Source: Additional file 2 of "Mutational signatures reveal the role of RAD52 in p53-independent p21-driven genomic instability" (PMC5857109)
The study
The authors use p53-deficient human cells in which doxycycline switches on the cell-cycle inhibitor p21 (Tet-ON), and ask how prolonged p21 expression affects the ways cells handle DNA damage, including translesion synthesis, in which specialised polymerases copy past damaged bases.

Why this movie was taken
It is the uninduced condition (Tet-OFF, no p21 induction) in Saos2 cancer cells, to be compared with induced cells. The live cell carries a GFP-Polκ vector; the grey signal should be GFP-tagged Polκ, a translesion polymerase, brighter where there is more of it. A pulsed 355 nm UVA laser was aimed along an 8 µm line within the nucleus to damage DNA. Single panel, greyscale, 63x water lens with sCMOS camera. The printed clock runs from 0 to 897 s over 300 frames, so about 3 s apart. No scale bar is visible in the frames supplied. The exact moment of irradiation relative to the clock is not stated.

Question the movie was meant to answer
Does the distribution of Polκ in the nucleus change after local laser damage when p21 is not induced, and if so where and how fast?

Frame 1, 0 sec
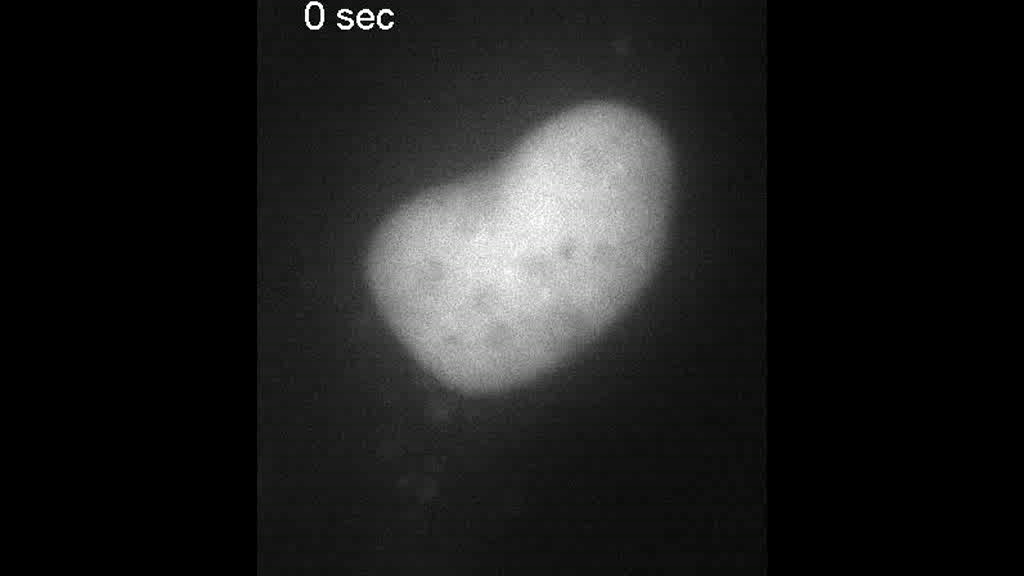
The nucleus of this living Saos2 cell holds a large, mostly unbound pool of Polκ, a Y-family polymerase that can copy past certain damaged bases when the replicative polymerases stall. Polκ fills the kidney-shaped nucleus and is scarce in the cytoplasm, as expected of a protein imported to work on DNA. Several small, rounded regions hold less of it; they are probably nucleoli or other dense compartments, though no second marker confirms this. The brighter middle may simply be where the nucleus is thickest, since out-of-focus light adds to the signal.

In other work, Polκ is brought to stalled forks through PCNA, especially once PCNA is ubiquitinated, and also takes part in repair synthesis. p21 binds PCNA tightly, and p21 that resists degradation blocks Polκ foci after UV unless its PCNA-binding motif is removed (PMC3737556). This cell has not been induced to make p21, so it tests how Polκ behaves when that competitor has not been raised.

The UVA laser damages DNA along an 8 µm line, and recruited Polκ should build up there as freely diffusing molecules are captured. At 0 s Polκ shows no stripe. It forms only two small, faint spots near the middle of the nucleus, about a tenth brighter than their surroundings, so either the laser has not yet fired or no detectable recruitment has begun. This largely even distribution is the baseline.

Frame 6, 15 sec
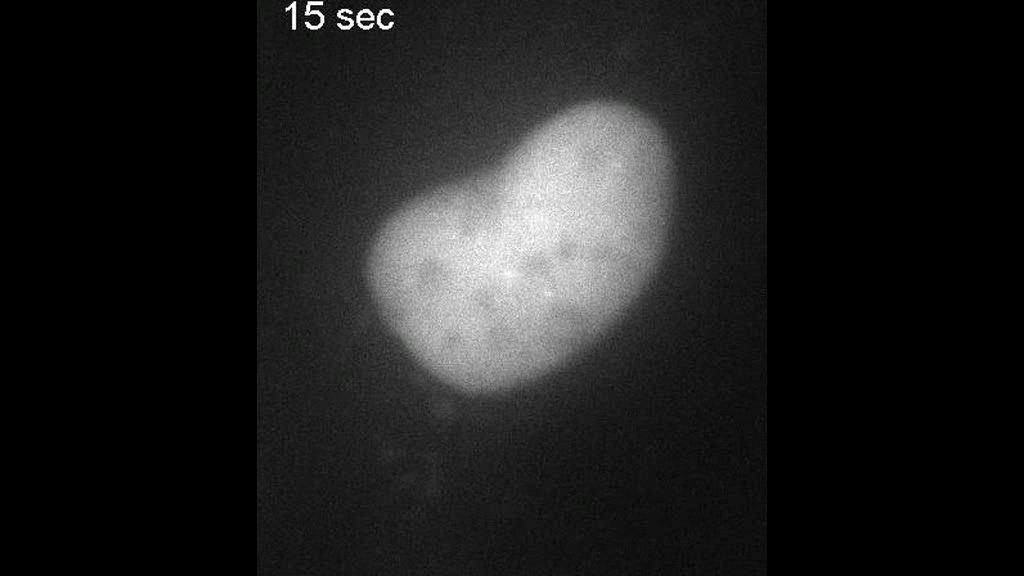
Polκ is still mostly a mobile pool spread through the nucleus, and it has not built up along any line in these 15 s. The two small Polκ spots near the middle of the nucleus persist and stand out slightly better against their surroundings. Because they keep their places while the diffuse signal flickers, they are probably small clusters of bound polymerase, perhaps at replication sites or nuclear bodies. As they predate any visible stripe and do not form one, they are poor evidence of laser-induced recruitment.

The nuclear outline, the Polκ-poor compartments and the total nuclear signal hardly change, with the total falling only about 1%. The pool is therefore stable before damage, and imaging alone bleaches it slowly.

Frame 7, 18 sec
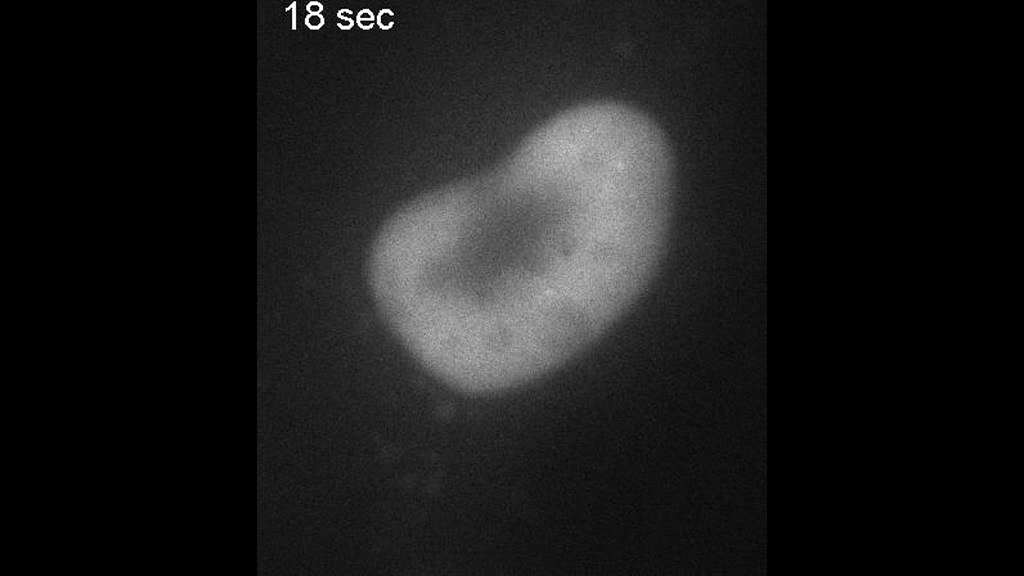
The UVA laser has almost certainly just fired, destroying GFP fluorescence on Polκ faster than fresh molecules can refill the site. Between 15 and 18 s, what was the brightest part of the nucleus becomes a broad, dim trough along its long axis, where little more than a third of the signal remains, and the nucleus as a whole loses about a quarter. Polκ itself has probably not left: no ordinary relocation would empty this band so abruptly without a matching gain elsewhere, and the rest of the nucleus dims too, least at the margins far from the beam. That graded loss suggests bleached and intact molecules are already mixing, though stray laser light could contribute. Diffusion, with the beam's spread above and below focus, would also blur the trough's edges.

The brighter of the two central Polκ spots, beside the trough, is no longer distinguishable, while the other persists faintly.

No recruitment is visible yet. Simple refilling should only level the trough; a line rising above its surroundings would indicate Polκ being retained at damage.

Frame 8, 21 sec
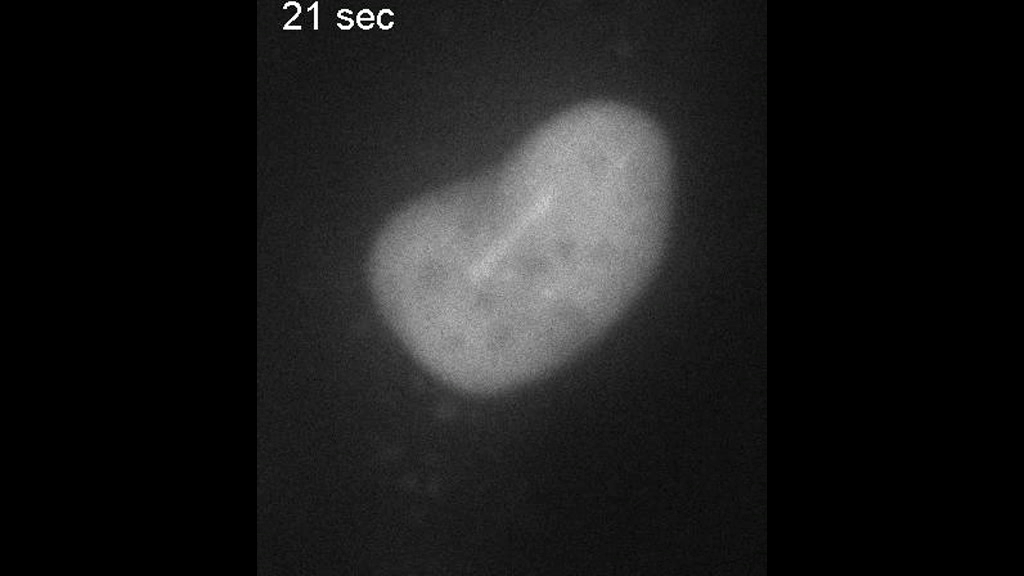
Polκ is now being held at the damaged DNA: within about 3 s, a thin, straight line of it has risen above its surroundings along the axis of the bleached trough. Meanwhile, fluorescent Polκ has refilled most of the trough and the nuclear margins have dimmed slightly, as expected if intact and bleached molecules are mixing. Most of the pool must therefore be very mobile. Refilling alone would only level the signal, so the line means that arriving molecules bind there. Light-induced fluorescence is a less likely cause, because no line was visible at 18 s.

The line is much narrower than the trough, so binding sites are probably concentrated where the beam was focused, whereas bleaching spread more widely. Such fast capture probably relies on factors already at hand rather than on new PCNA ubiquitination, which in irradiated chicken cells was first scored at 5 min and came much later in G1 (PMC2814862). New loading of PCNA itself is also slow at UVA tracks in other cells, peaking at 4–6 min, whereas PARP1 peaks within about a minute (PMC6284507). PARP-dependent scaffolds therefore fit this speed better, but the movie cannot identify the partner. One older central Polκ spot persists, separate from the line.

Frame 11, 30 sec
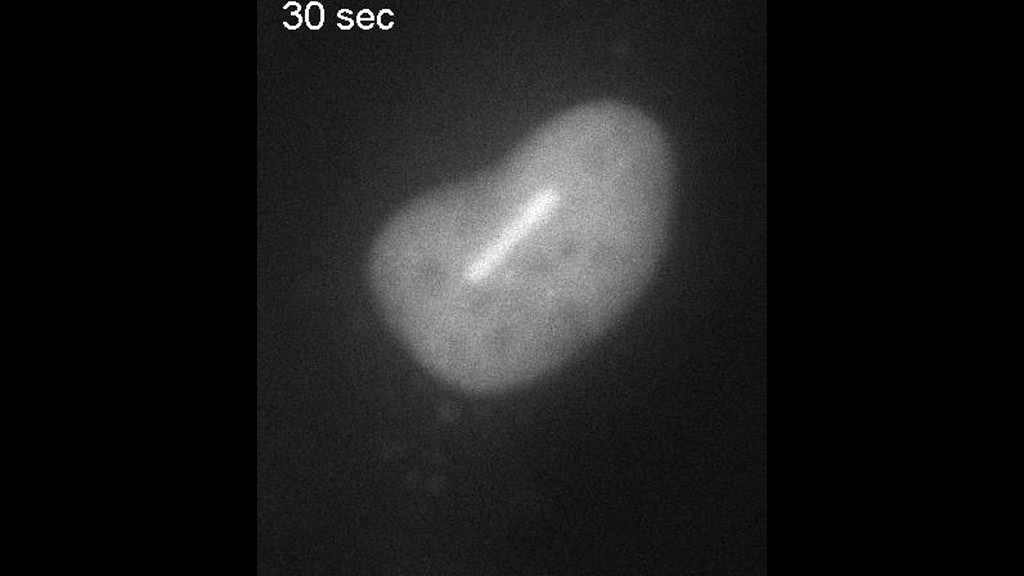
Polκ keeps accumulating at the damaged DNA: over these 9 s the faint line becomes the brightest structure in the nucleus, gaining signal at each step without a visible plateau. This progressive gain, well after the pulse, strengthens the case for binding over light-induced fluorescence, which should appear at once and not keep growing.

Free Polκ is the supply. The nucleoplasm thins by a few percent while the total nuclear Polκ signal holds steady, so molecules are moving to the damage rather than being lost to imaging bleach. Beside the stripe the pool still refills slightly and shows no distinct depleted halo, so diffusion seems to replace captured molecules quickly, and binding or the creation of binding sites probably sets the pace.

The stripe looks somewhat wider but nearly keeps its length and its fairly sharp ends, so retention stays confined to the irradiated chromatin. UVA lasers can cause strand breaks and oxidised bases; PARP-dependent signalling could add binding sites within seconds, and PCNA loading could add more over minutes, but neither is labelled. The older central Polκ spot remains faint, showing no comparable gain.

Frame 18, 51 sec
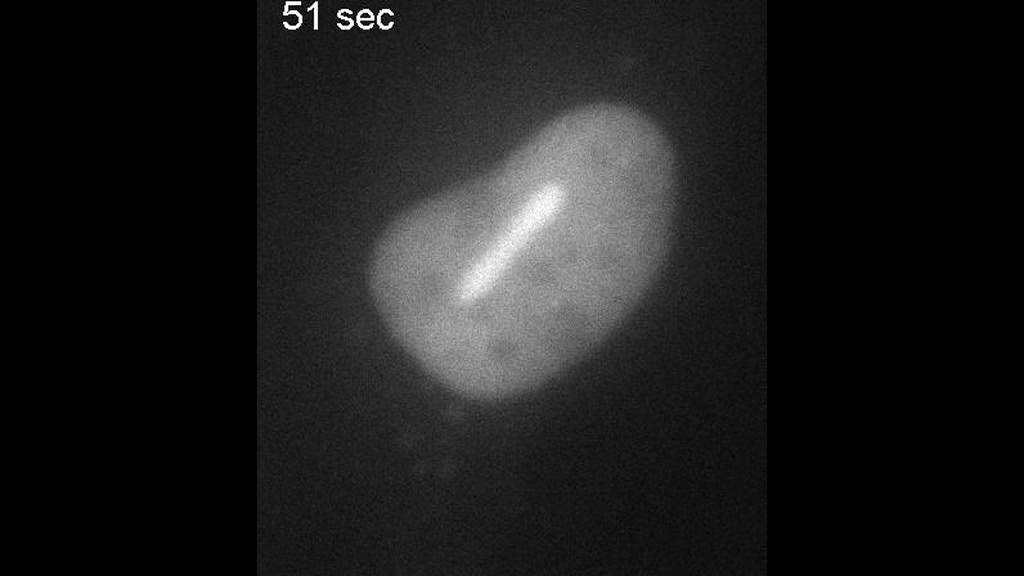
The damaged chromatin itself now seems to be spreading, taking its bound Polκ with it while more Polκ still arrives. The Polκ stripe lengthens steadily by about a fifth and also widens. Its brightness along the axis barely rises, yet the total Polκ held there grows by about a third. The flat brightness therefore means that the gain is spread over a larger track, not that binding has already balanced release.

Continued capture at the fringes of the beam could also enlarge the stripe. However, Polκ-poor compartments near its lower end shift outward in the same direction, by less than half as far, while the one near the upper pole barely moves. Displacement that fades with distance is what a track pushing on its surroundings would give. In other cells, PARP-driven relaxation of laser-damaged chromatin peaks about a minute after damage and pushes neighbouring chromatin away (PMC12276361); that is the likely cause here, but unproven. The nucleus also bulges slightly at its lower end.

Faint cytoplasmic spots on opposite sides draw toward the nucleus, so the cell may also be contracting, which could contribute to the deformation. The surrounding Polκ pool remains substantial.

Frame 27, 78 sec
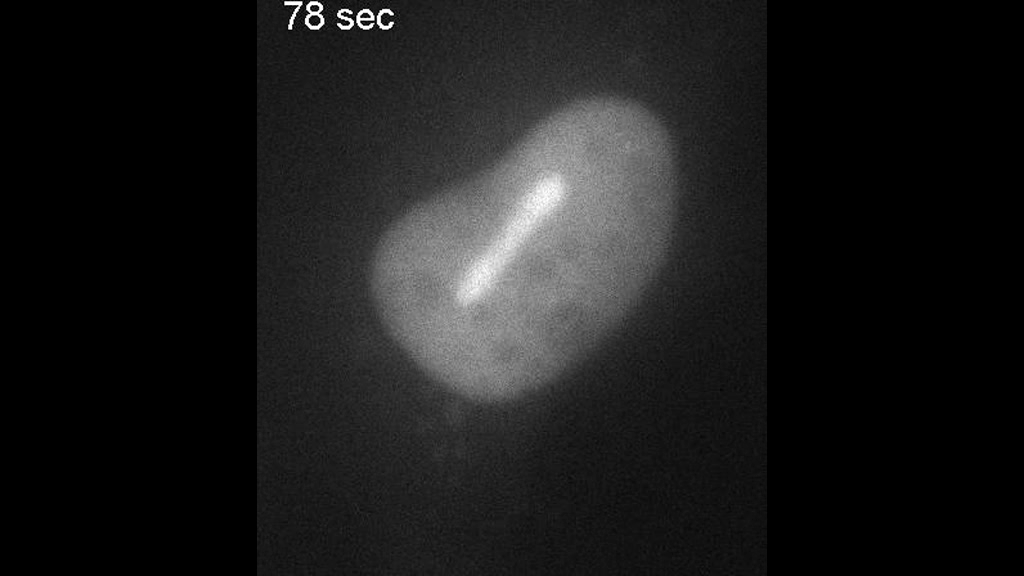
Polκ recruitment is approaching a plateau: over these 27 s the total Polκ held on the track grows by only about a tenth, and the stripe's brightness along its axis stays level. Polκ is probably still exchanging at the damaged DNA, with binding coming close to balancing release. The free pool dims gradually, through capture, imaging bleach or both.

The bound Polκ is slightly uneven. The stripe's upper end becomes a little broader, while its middle and lower parts keep their width. Damage dose, chromatin density or local tilting could each produce this.

Lengthening continues but slows, to about 7%. The upper end and the nearby Polκ-poor compartment shift together toward the upper nuclear pole, which itself moves outward, while compartments at the other end move slightly the opposite way. Compartments beyond the two ends separate by about as much as the stripe grows, so in this interval relaxation of the track and stretching of the whole nuclear interior cannot be told apart. The cytoplasmic spots below still approach the nucleus, but the upper one no longer does, so whole-cell contraction is less certain.

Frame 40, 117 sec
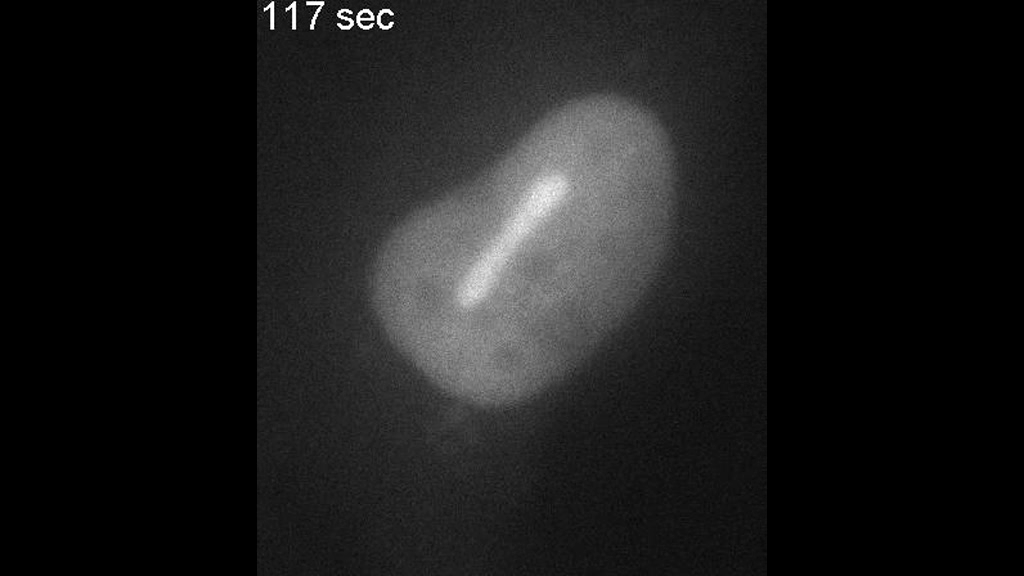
Polκ retention at the damaged chromatin has stopped growing and is holding, and the track has reached its greatest length. Over these 39 s the stripe dims slightly alongside the surrounding nucleoplasm, while its share of the nuclear Polκ signal stays within about 2%. Net capture would raise that share and net release would lower it, so the parallel dimming points mainly to imaging bleach of bound and free molecules in near balance.

Bound Polκ keeps its sharp lateral limits and broader upper end, so neither binding nor chromatin spreading is extending far from the irradiated track. Lengthening stops at about 100 s, when the stripe is roughly a third longer than it was at 30 s, and then begins to reverse slightly. The nucleus has stretched by only about 5% in the same time, and Polκ-poor compartments beyond the stripe's ends have separated by about half the distance the stripe has gained. Uniform nuclear stretching therefore cannot explain the growth. Relaxation of the damaged chromatin, which in other cells also peaks about a minute after damage and then stays open for minutes (PMC12276361), is the better candidate, with nuclear deformation adding to it. Exchange at the damage remains likely but is not measured here.

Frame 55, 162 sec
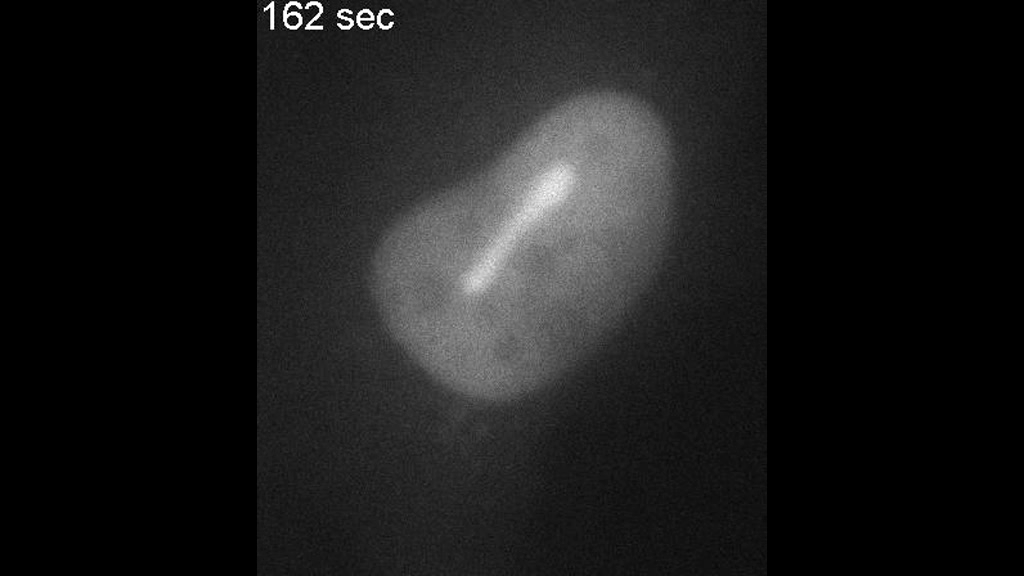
Polκ stays bound to the damaged chromatin, which is now being carried through the nucleus. Over these 45 s the whole stripe drifts steadily toward the upper pole, its lower end moving furthest, and shortens by at most a few percent. Polκ-poor compartments near its lower half drift the same way, while the nuclear outline moves less. Bound Polκ is therefore probably riding on moving chromatin rather than leaving one end and binding at the other. Forces from the cytoskeleton could produce such a shift, but no such structure is labelled.

Because the stripe stays nearly as long while it drifts, the damaged chromatin is probably still in its relaxed state; this movement carries it without closing it up.

The stripe's lower half becomes thinner and somewhat dimmer, while its upper end stays broad and bright. Polκ could be releasing sooner where damage is lighter or repair faster, but compaction or tilting out of focus could look similar. Contrast with the free pool is largely kept, and the track's share of the nuclear signal falls only by about 6%, so there is no sign of wholesale release.

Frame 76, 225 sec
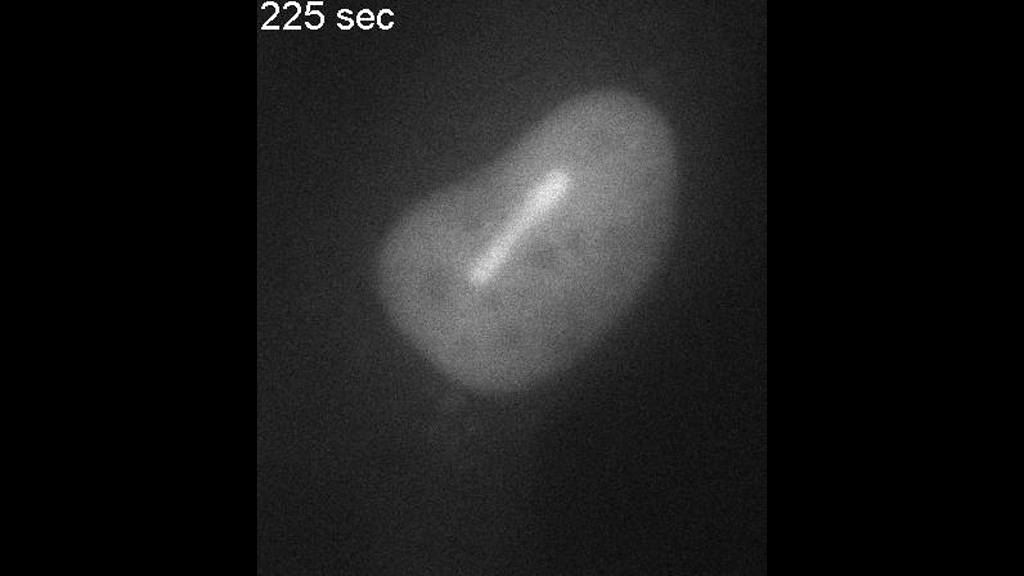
The damaged chromatin is probably drawing back together, and some Polκ is leaving it. Over these 63 s the Polκ stripe shortens steadily by roughly a tenth, reversing part of its earlier lengthening. Most of this comes from the lower end. The lower nuclear pole and the nearby Polκ-poor compartments retreat the same way, so much of the shortening probably comes from the nucleus recoiling along its long axis.

The upper end also moves slightly inward while its nuclear pole stays put, so carriage with the whole nucleus cannot explain everything. Local chromatin recompaction could; in other cells, laser tracks relax, stay open for a few minutes and then slowly recondense (PMC12276361). Early Polκ release at the tips, where damage may be lighter, would look similar.

Compaction alone should concentrate the signal, yet the stripe does not brighten and its broad upper part narrows slightly. The total Polκ held there falls by about a tenth while the free pool beside it does not fade, so imaging bleach is not enough and slow net release is the better reading, with tilt or focus as a possible contributor. Its contrast with the free pool remains strong, so most of the binding persists more than three minutes after damage.

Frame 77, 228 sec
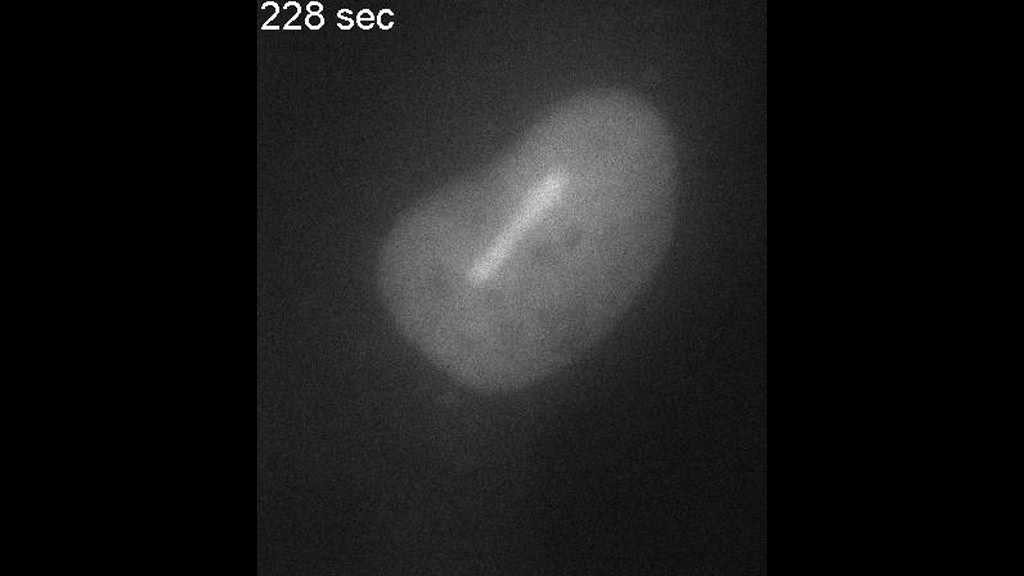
Polκ has probably not been released suddenly; the view has most likely shifted to a different depth in the same nucleus. Within 3 s the Polκ stripe dims in one step, most clearly at its upper end, while keeping its position and nearly its length. At the same moment the whole nuclear margin softens and spreads slightly, the indentation on the nucleus's concave side looks different, and a small Polκ-poor compartment beside the stripe becomes more distinct. Unbinding alone would not change the nuclear outline or the appearance of these compartments, and the surrounding nucleoplasm shows no matching gain in Polκ. A refocus or a small vertical movement of the cell explains all of these together, though a rapid nuclear movement is possible.

The stripe now looks more even in brightness along its length, so the extra brightness of its upper end was partly a matter of depth. The upper end remains the broader part, however, so that taper is not just an effect of this focal plane. Polκ still clearly marks the damage, but brightness before and after this step should not be compared directly as binding.

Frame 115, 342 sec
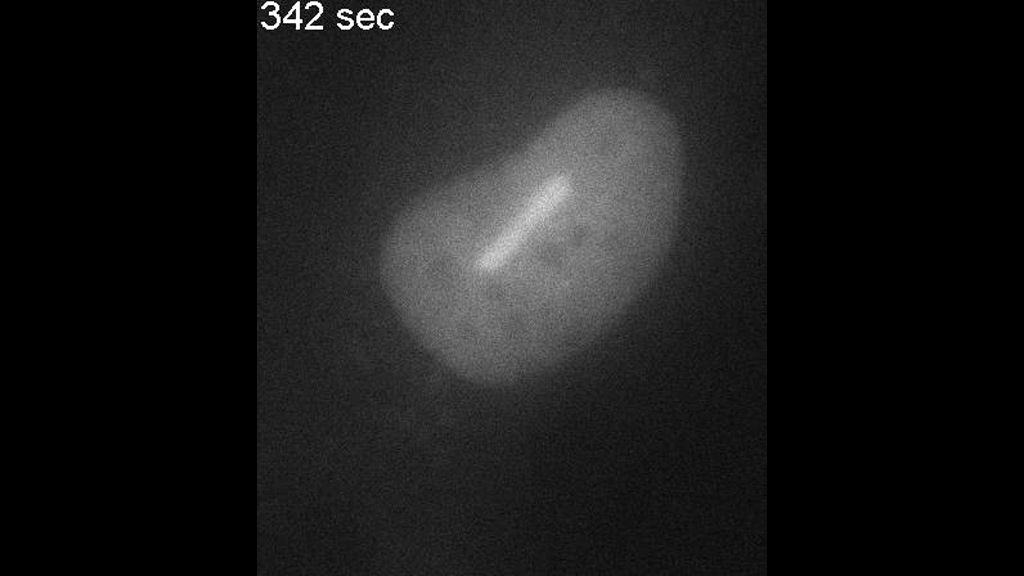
Polκ stays bound to the damaged chromatin, which is probably still slowly contracting along its track. Over these 114 s the Polκ stripe shortens gradually by a tenth or slightly more, bringing it back to about the length it had when it first became strong. Its lower end moves inward further than the Polκ-poor compartment beside it, and its upper end also moves inward although the upper nuclear pole does not retreat. Compartments beyond the two ends close up by only 1–2%, so deformation of the interior explains little of the shortening. Local recompaction fits better and, in other cells, follows relaxation over minutes (PMC12276361). Tilting or early release at the tips could look similar.

The nucleus is reshaping too: its indentation becomes shallower and the stripe turns by a few degrees, probably because forces on the nucleus shift the chromatin beneath.

The stripe recovers part of its contrast within seconds of the 228 s step, which supports the focus explanation. It then fades slowly, and the track's share of the nuclear Polκ signal falls by about a tenth while the free pool stays level, so a modest net release probably continues. More than five minutes after damage, most binding sites persist or are replaced nearly as quickly as repair removes them; exchange cannot be measured here.

